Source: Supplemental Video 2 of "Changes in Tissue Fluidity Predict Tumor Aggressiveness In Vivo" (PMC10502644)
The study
The authors combine published in vivo magnetic resonance elastography of tumors, tabletop elastography of collagen gels, and live microscopy of patient tumor pieces, to ask how tissue mechanics relate to what cells do in a tumor.

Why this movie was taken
It is one of four live observations of different regions of the same tumor, a stage 2 invasive ductal breast carcinoma from a 48-year-old woman. Millimeter-sized pieces were cut by scalpel after surgery, kept in culture medium and imaged in 3D on a spinning disc confocal microscope. Red is a vital DNA stain (SPY650-DNA, nuclei); green is a vital F-actin stain (SPY555-Actin). No treatment is mentioned. Single panel; scale bar 50 µm. The methods give one 3D stack every 10 min over 12 h, but no clock is printed and this movie's own duration is not known. Its specific description was not available, so which tissue region it shows is unsure, as is whether the frames are projections or single planes.

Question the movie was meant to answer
Do cells in this piece of living tumor change position over time, and does this differ between regions?

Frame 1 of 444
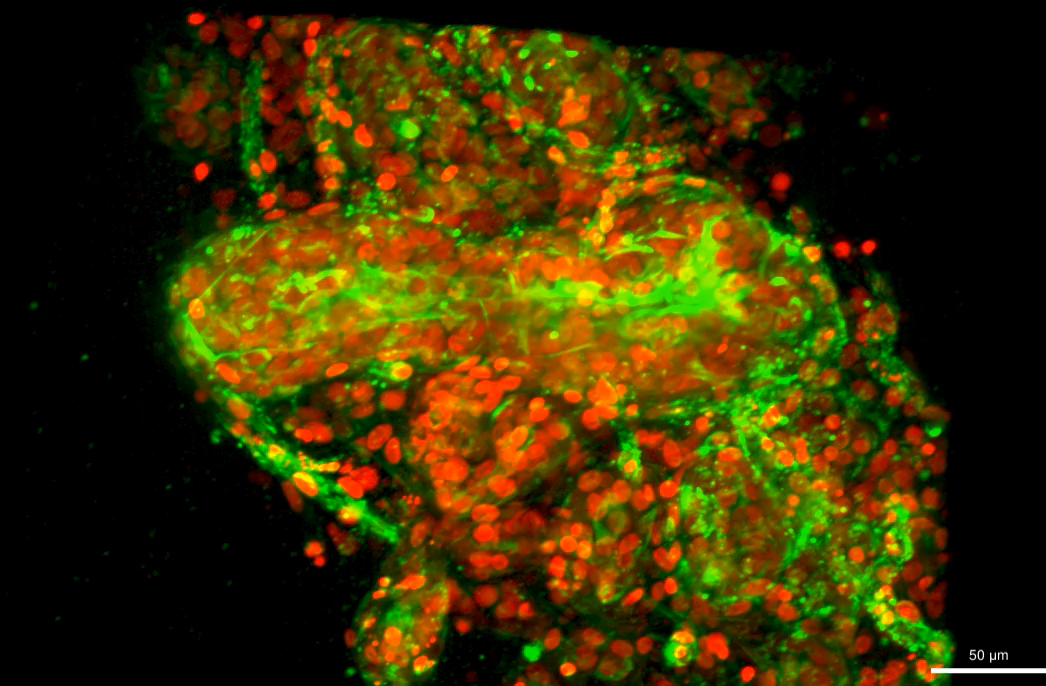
This living piece of breast carcinoma still keeps its tissue architecture, with compact groups of probable carcinoma cells set in a more open, mixed stroma. The largest group is an elongated, blunt-ended cord, where the DNA stain shows tightly packed, large oval nuclei. F-actin concentrates along its axis and branches at one end. This could be apical cortex around a narrow, duct-like lumen, or actin-rich cells lying over or within the nest; without polarity or lineage markers I cannot decide. Thin actin-rich layers wrap parts of the cord's edge, probably fibroblasts, myoepithelial cells or vessel wall. Below the cord, rounder, more separated nuclei probably include immune and stromal cells, and smaller, compact, bright nuclei may be lymphocytes or dying cells.

In epithelia generally, cortical actin and cell-cell adhesion hold neighbours together, and cells can change places only if they deform and remodel those contacts. Crowding can jam them, while softer, more deformable cells can squeeze past one another. Single cells in stroma can instead crawl through gaps in the matrix.

The movie asks which of these cells actually move, and whether packed and loose regions differ. One frame shows the arrangement, not motion: the elongated nuclei hint at deformation or alignment, but cannot show that the tissue is fluid.

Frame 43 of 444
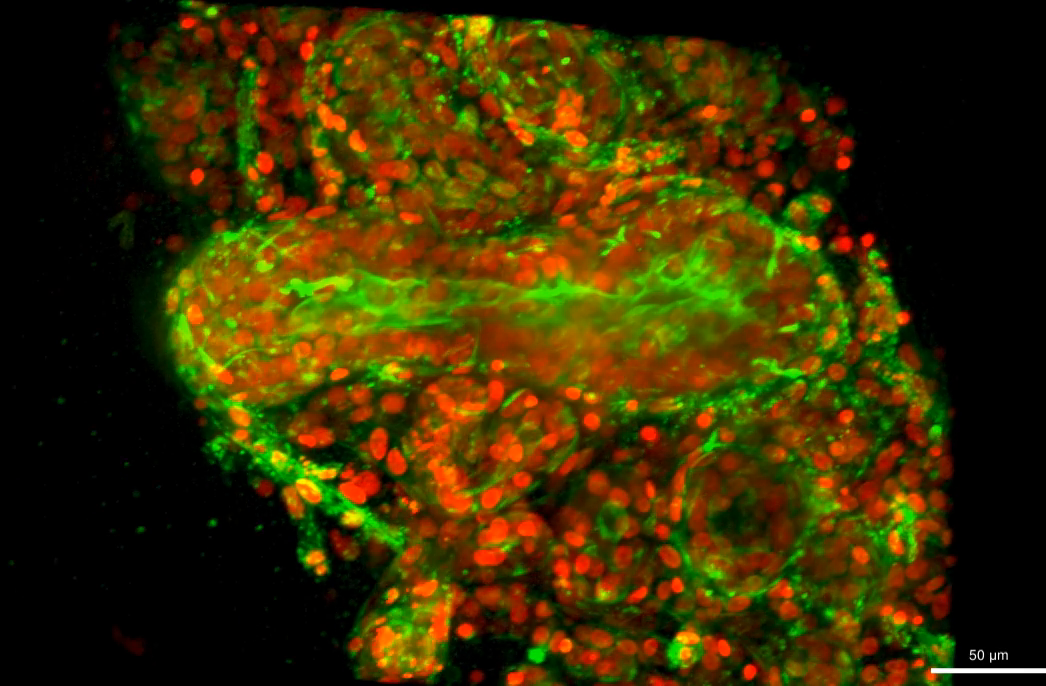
One loose part of the tumor piece moves while the rest mostly holds. At the outer corner beyond the cord's broad end, about five loosely packed nuclei shift together toward the body of the piece, 10–13 µm between frames 19 and 43, narrowing a gap. Tissue beside them moves only 2–3 µm. A cut flap pulled in by cell contraction would do this, but so would passive settling; no marker reports tension. The picture renews every six frames, so one stack per 10 min would make this interval about an hour.

Elsewhere, surface cells and actin fragments fade across nest and stroma together and others appear beneath them, so the imaged volume probably also slips in depth. I would not count those changes as migration or actin turnover.

The uncovered layer clarifies the architecture. Below the cord, granular actin, perhaps surface cells damaged by cutting, gives way to a round nest with a thin actin-rich rim and a dark centre. The earlier note treated this area as mainly loose stroma, but it also holds organized epithelial-like nests. The dark centre could be a lumen, dead tissue, or poor dye or light penetration; a small actin ring beside it could be a vessel or tiny gland. The cord's axial actin persists as strands around nucleus-sized gaps, favouring actin within the nest.

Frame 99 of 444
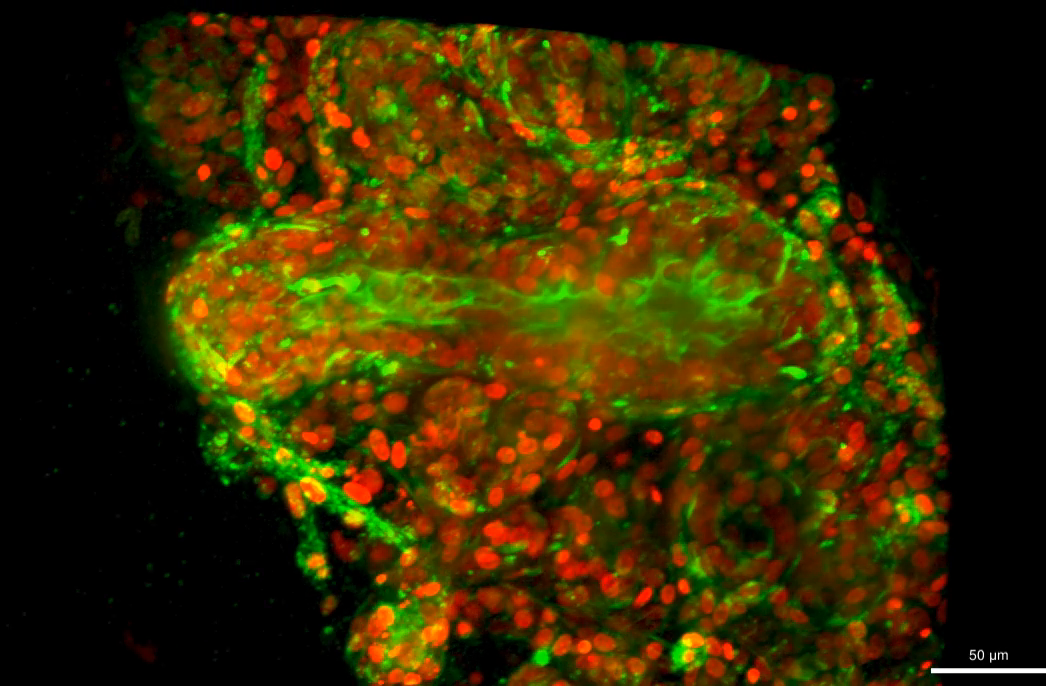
The loose corner of the piece keeps folding in: its nuclei move another 9–15 µm inward by frame 67, closing most of the gap, then slow. The nearby cord outline and its edge nuclei hold within a few micrometres, so this is local movement, not flow of the whole tumor.

Inside the cord the packed nuclei show no clear exchange of neighbours, but small, narrow, bright nuclei along its lower margin change shape or place from one image to the next. From about frame 85 one of them lies kinked beneath the broad end. Lymphocytes squeezing between carcinoma cells would look like this; condensed dying or dividing nuclei are possible. Other nuclei fade in and out in nest and stroma alike, which still fits slow slippage in depth.

The cord now looks more like a duct. Its axial actin band sharpens toward the broader end into a scalloped border whose arcs cup neighbouring nuclei. Cells around a flattened lumen would give this pattern through apical cortex and lateral junctions, although a matrix core with cell protrusions remains possible.

In the round nest, the actin rim fades but nuclei still surround the dark centre, favouring a cavity or dead core that extends in depth. Compact actin-rich bodies near the cord's broad end change shape; they may be immune cells or contracted epithelial cells.

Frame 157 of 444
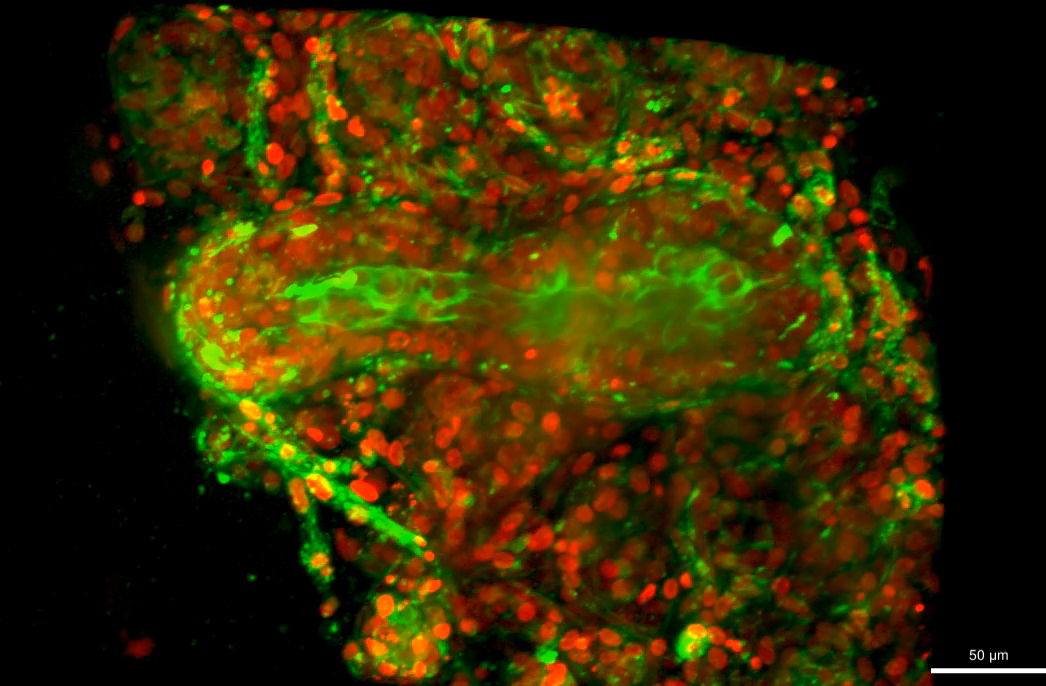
The cord's packed cells keep their neighbours, while single small cells within it are probably active. Beneath the broad end, the small, kinked, bright nucleus shifts about 6 µm by frame 121, rounds into a ring by frame 127 and is then lost. A deforming lymphocyte, or chromatin condensing in a dying or dividing cell, could do this.

Just inside the cord's edge, a rod-like, actin-rich body shortens from roughly 18 to 11 µm between frames 121 and 151, about 50 min at one image per 10 min, and becomes short and angular while nearby stromal cells nearly hold their places. A retracting cell fits, although tilt or slippage in depth could contribute. A second compact body fades without travelling away.

Toward the broad end, the scalloped actin border resolves into arcs and at least one closed ring around a nucleus. Part of the axial actin is therefore cortex belonging to cells there, probably lining a flattened lumen or packed within it; a newly revealed layer or cell rounding could explain the change.

The round nest's dark centre shrinks, which fits a cavity ending with depth better than cells migrating inward. The nucleus-bearing actin strand below the cord persists, probably a vessel or fibroblast bundle.

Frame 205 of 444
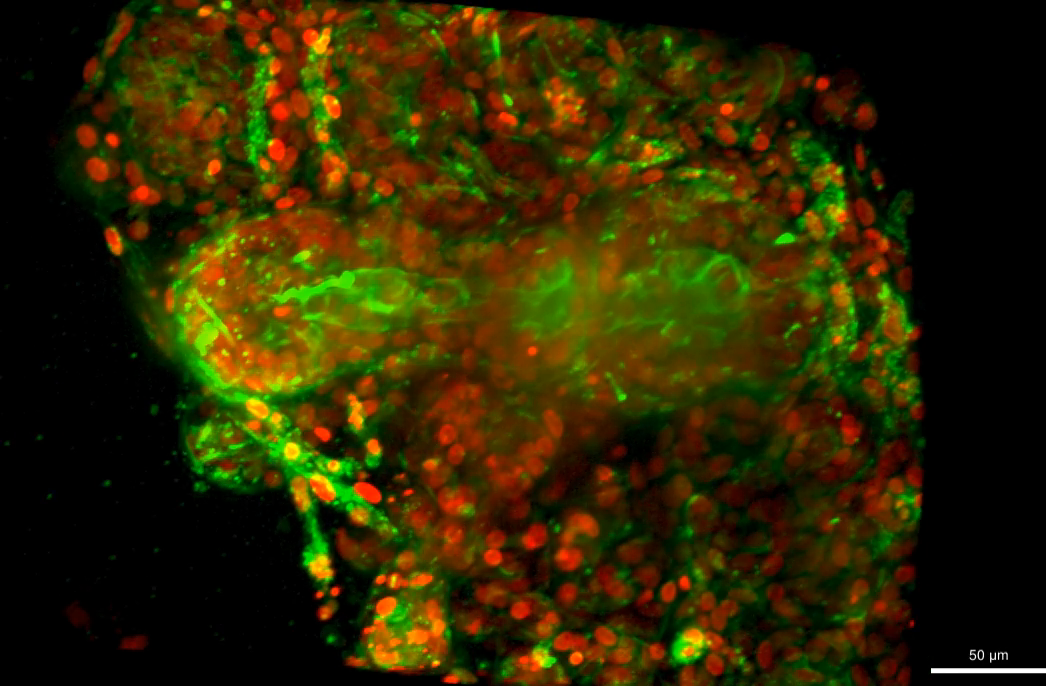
A small cell is probably migrating within the packed cord. Along its lower margin, a small, bright nucleus wanders back and forth between frames 157 and 193, covering about 40 µm in an hour at one image per 10 min while never going more than 13 µm from its start. It stretches and rounds up as it goes, and larger nuclei nearby shift only about 3 µm. Reversal and deformation argue for crawling over a slide in depth, although two similar cells could alternate. A lymphocyte is likely: in slices of human lung and ovarian carcinoma, resident CD8 T cells move within tumor islets and can alternate forward and backward [PMC4600956]. A second bright nucleus above the axial actin shifts about 12 µm and becomes ring-like, so condensation in death or division is possible there.

Near the blunt end, a compact actin-rich body shifts about 10 µm inward while changing outline; it may be another crawling cell. Nearby, a broad actin patch resolves into a thin, straight rod, probably an elongated cell or process.

The packed carcinoma nuclei keep their neighbours. At the outer edge of the upper nest, nuclei brighten almost in place, so they probably enter the imaged volume rather than migrate out. The axial actin at the blunt end still encloses rounded, cell-like spaces, perhaps separate pockets rather than one lumen.

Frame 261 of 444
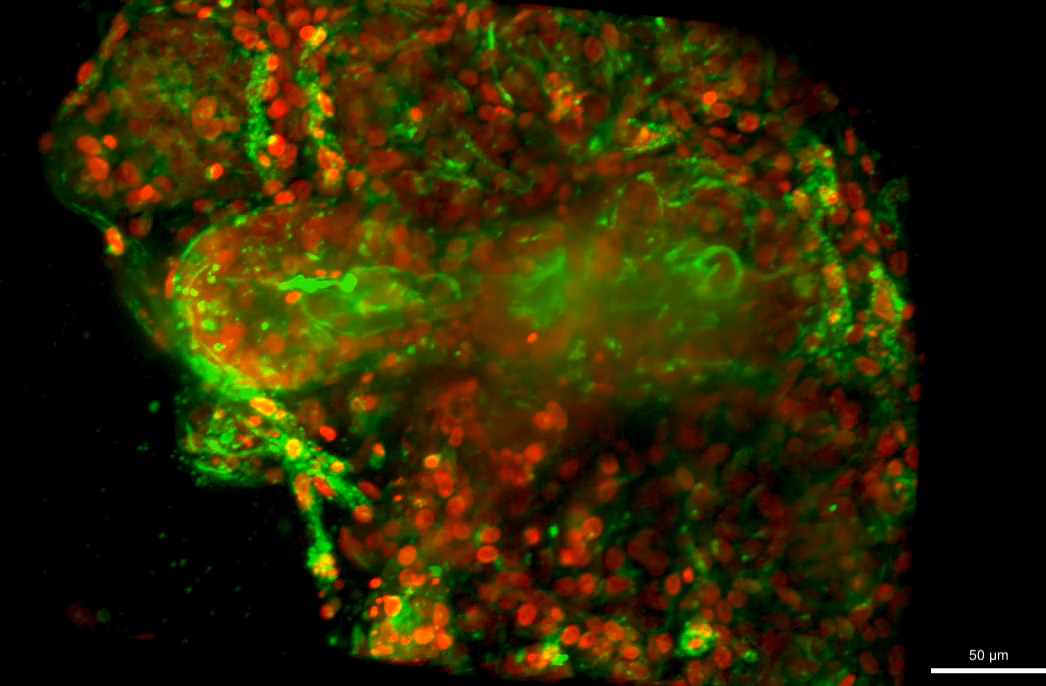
The packed cord still shows no neighbour exchange, and several actin-rich bodies within it are lost one by one. Near the broad end, one compact body shrinks almost in place and vanishes; a second, tailed body slides roughly 10 µm along its own tail as it fades. Retraction, death or crawling could explain these over about 90 min, and so could slippage in depth. The thin rod at the blunt end is also lost, leaving scattered actin puncta just inside the cord's edge.

Small, bright nuclei appear beside the axial actin rod by about frames 247–259. They could be immune cells within the lumen-like space or condensed, dying cells; arrival and entry into the imaged volume look alike.

The actin ring around a nucleus persists, about 18 µm across, so it is probably the stable cortex of a rounded or enclosed cell. A thin strand emerges between it and the cord's edge, perhaps a lateral junction or cell process.

The broad-end side of the piece shifts 4–8 µm as a block, while the stromal tract beside the upper nest moves about 1 µm. This looks like a slight turn of the piece, not cells changing neighbours. At the upper nest, a thin, nucleus-bearing layer now wraps the outer margin, probably fibroblasts or a cut-edge lining.

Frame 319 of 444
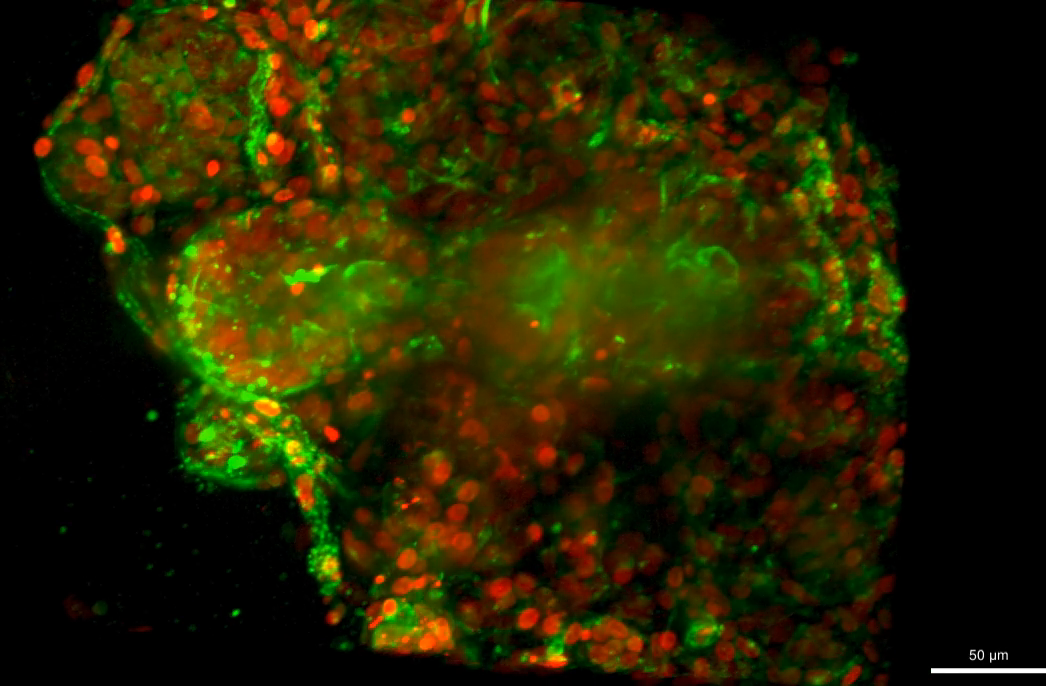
Two local movements stand out in tissue that otherwise keeps its neighbours. Beside the axial actin rod, a small nucleus moves about 8 µm along it between frames 283 and 313, then stops; its companion shifts about 4 µm toward the rod over the interval. Small immune cells crawling over an apical surface could do this, though dying cells could also be displaced passively.

In the small lobe beneath the blunt end, a compact actin-rich cell stands out by about frame 271 and changes between rounded and stretched outlines at almost every new image, shifting roughly 9 µm by frame 301. Shape change at this pace, beside nuclei that mostly hold, fits an amoeboid immune cell; a blebbing, damaged cell is the main alternative.

More slowly, the actin ring at the broad end becomes a partial arc, the axial rod shortens, its fine strands fade and one limb of the strand below the cord is lost, mainly between frames 307 and 319. These losses spread over at least two images and are no larger overall than changes earlier in the interval, so nothing marks a single abrupt event. Their occurrence in nest and stroma together still suggests some slippage in depth, but local actin disassembly cannot be excluded. Puncta at the blunt end brighten, possibly blebs.

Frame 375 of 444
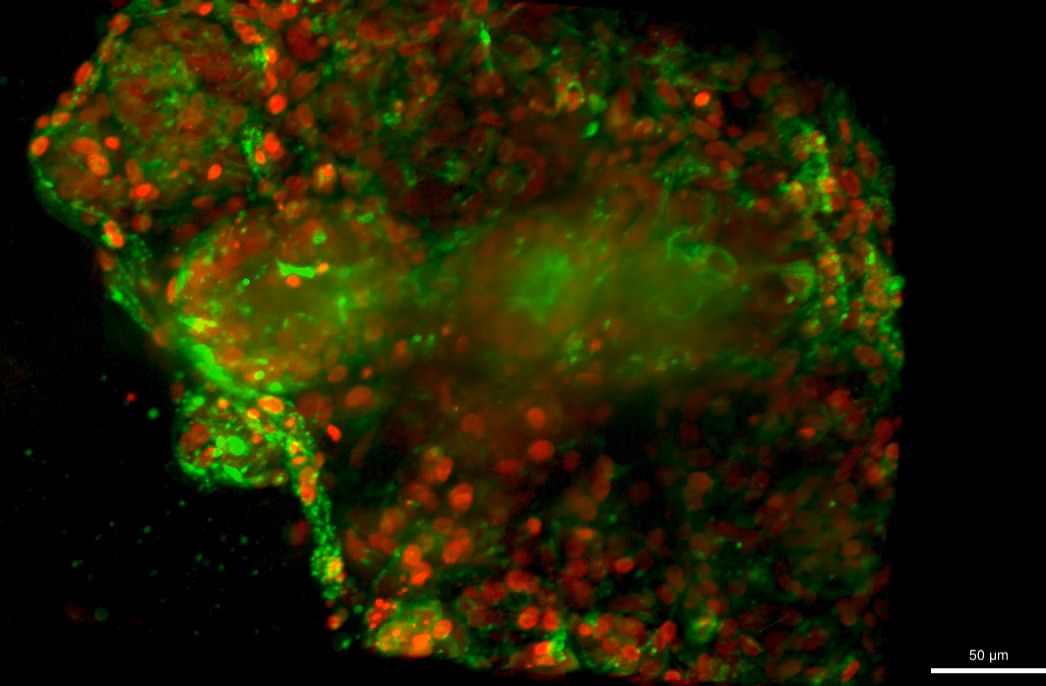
The tumor piece still keeps its neighbours in place in nest and stroma alike, so this interval adds no evidence of tissue flow. The axial actin rod and the two small nuclei beside it barely move, so the short shift I noted earlier does not continue. At the broad end, the partial actin arc reads again as a closed ring about 16 µm across, which favours intact cortex passing in and out of the section over a cell breaking down.

The actin-rich cell in the small lobe is the clearest activity. It changes outline in almost every new image, about 10 min apart, joining and separating from neighbouring actin-rich bodies, while the large nucleus beside it stays in place. Local amoeboid movement or blebbing in damaged cells would fit; slippage in depth alone would not readily produce repeated back-and-forth changes.

The cord's blunt end also changes. Its beaded and spiky actin persists to about frame 338, then gives way to a smoother rim with a thick band beside the small lobe. A contractile myoepithelial or fibroblast layer could do this, but so could a new layer entering view: the stromal tract beside the upper nest shortens between frames 328 and 338 while its adjacent nuclei stay put.

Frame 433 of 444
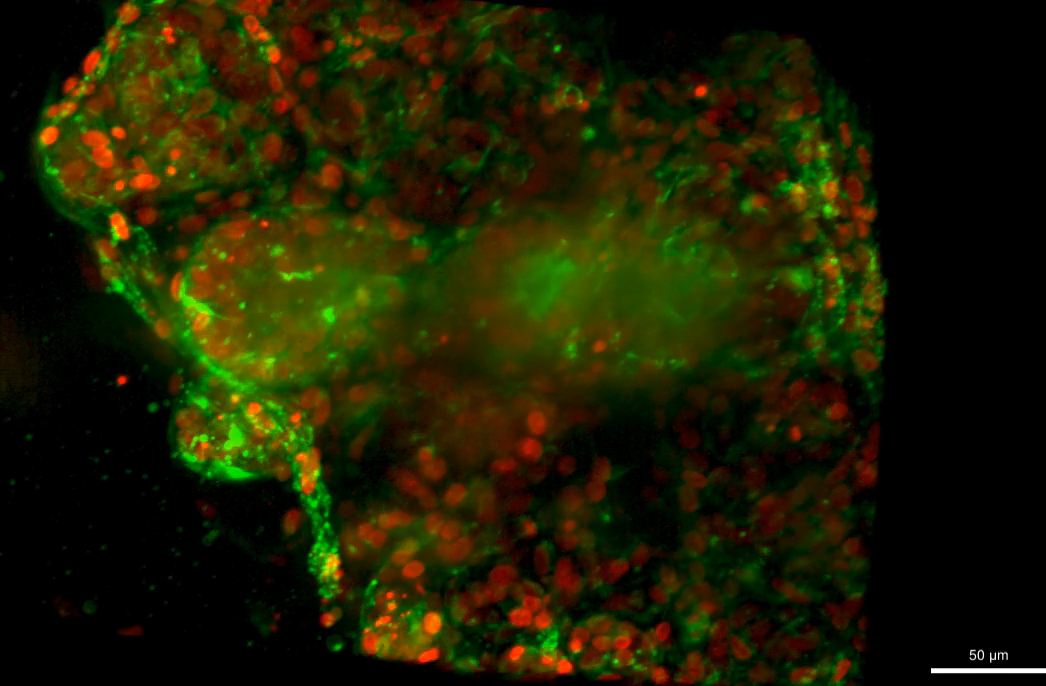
A small cell is moving inside the upper nest. A compact, bright DNA-positive body appears by frame 379 beside a pair of large nuclei, travels to the nest's rim by about frame 409, and turns back inward by frame 433. It covers about 34 µm in some 90 min and reaches 13 µm from its start, while the large nuclei beside it hardly shift between images. A reversing path argues for a crawling cell, probably a lymphocyte, over drift or a static apoptotic fragment. Two other bright bodies deeper in the nest behave differently: they brighten and separate slightly but stay within about 6 µm, which fits nuclear fragments, although slow lymphocytes are possible.

The larger nuclei keep their neighbours in both nest and stroma, so movement is by single cells, not tissue flow.

Actin structures fade in place. The axial rod narrows to a thin thread; the small nucleus below it is nearly lost, while the one at its tip dims but remains. The ring at the broad end gives way to a fan of fine fibres, perhaps stromal cells along the cord. Opposite margins draw in by 5–7 µm and part of the upper margin disappears, as a tapering piece slipping in depth would show, though slight shrinkage is possible.

At the blunt end, the thick actin band thins to a rim by about frame 404 as nuclei appear just inside it. This weakens my suggestion of a contractile layer.

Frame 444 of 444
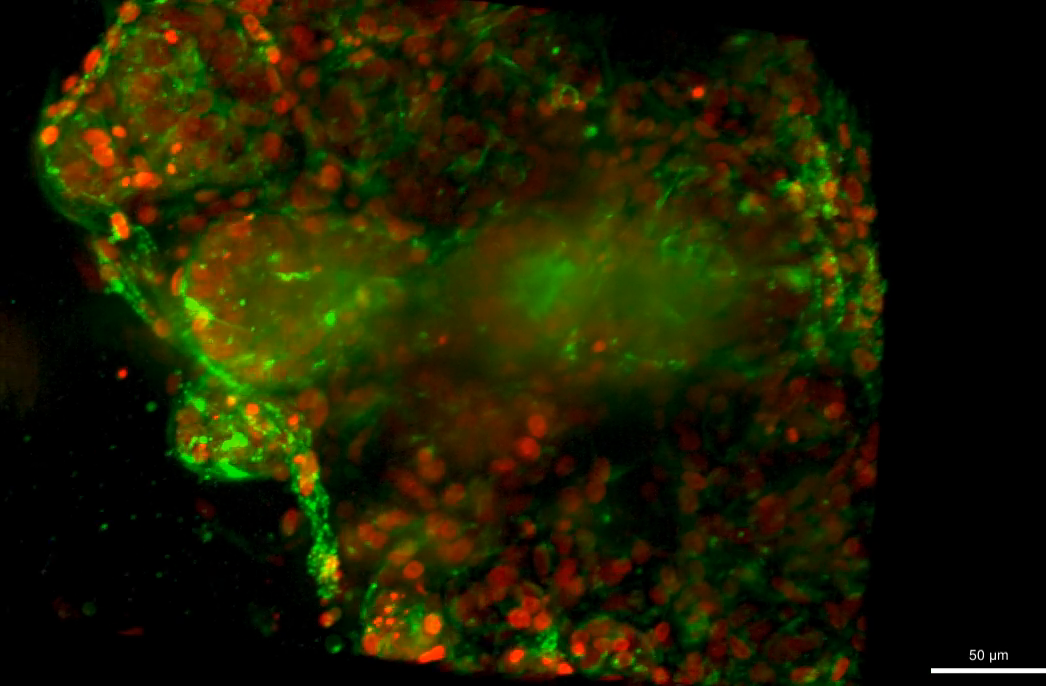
The tumor's large-scale architecture holds to the end: the cord's outline, its thin axial actin thread and most nuclei in nest and stroma keep their neighbours. This interval adds only one new image, about 10 min of tissue time, so small changes cannot be followed further.

In the upper nest, the wandering DNA-positive body moves about 3 µm more and comes to lie against a large bright nucleus. This continues the inward leg of its path and favours a crawling lymphocyte or other small cell. The two bright bodies deeper in the nest barely move, which still fits apoptotic fragments.

At the cord's upper edge, a small DNA-positive body appears about 6–7 µm farther outward along the margin by frame 439, beside nuclei that barely shift. It could be a lymphocyte squeezing past, or two separate bodies in turn. At the blunt end, an actin-rich cell shows a clearer thin process reaching into the nest, probably a protrusion or junction. In the small lobe, the compact actin body flattens and branches without leaving. The movie therefore ends with single-cell activity inside tissue that is not flowing.

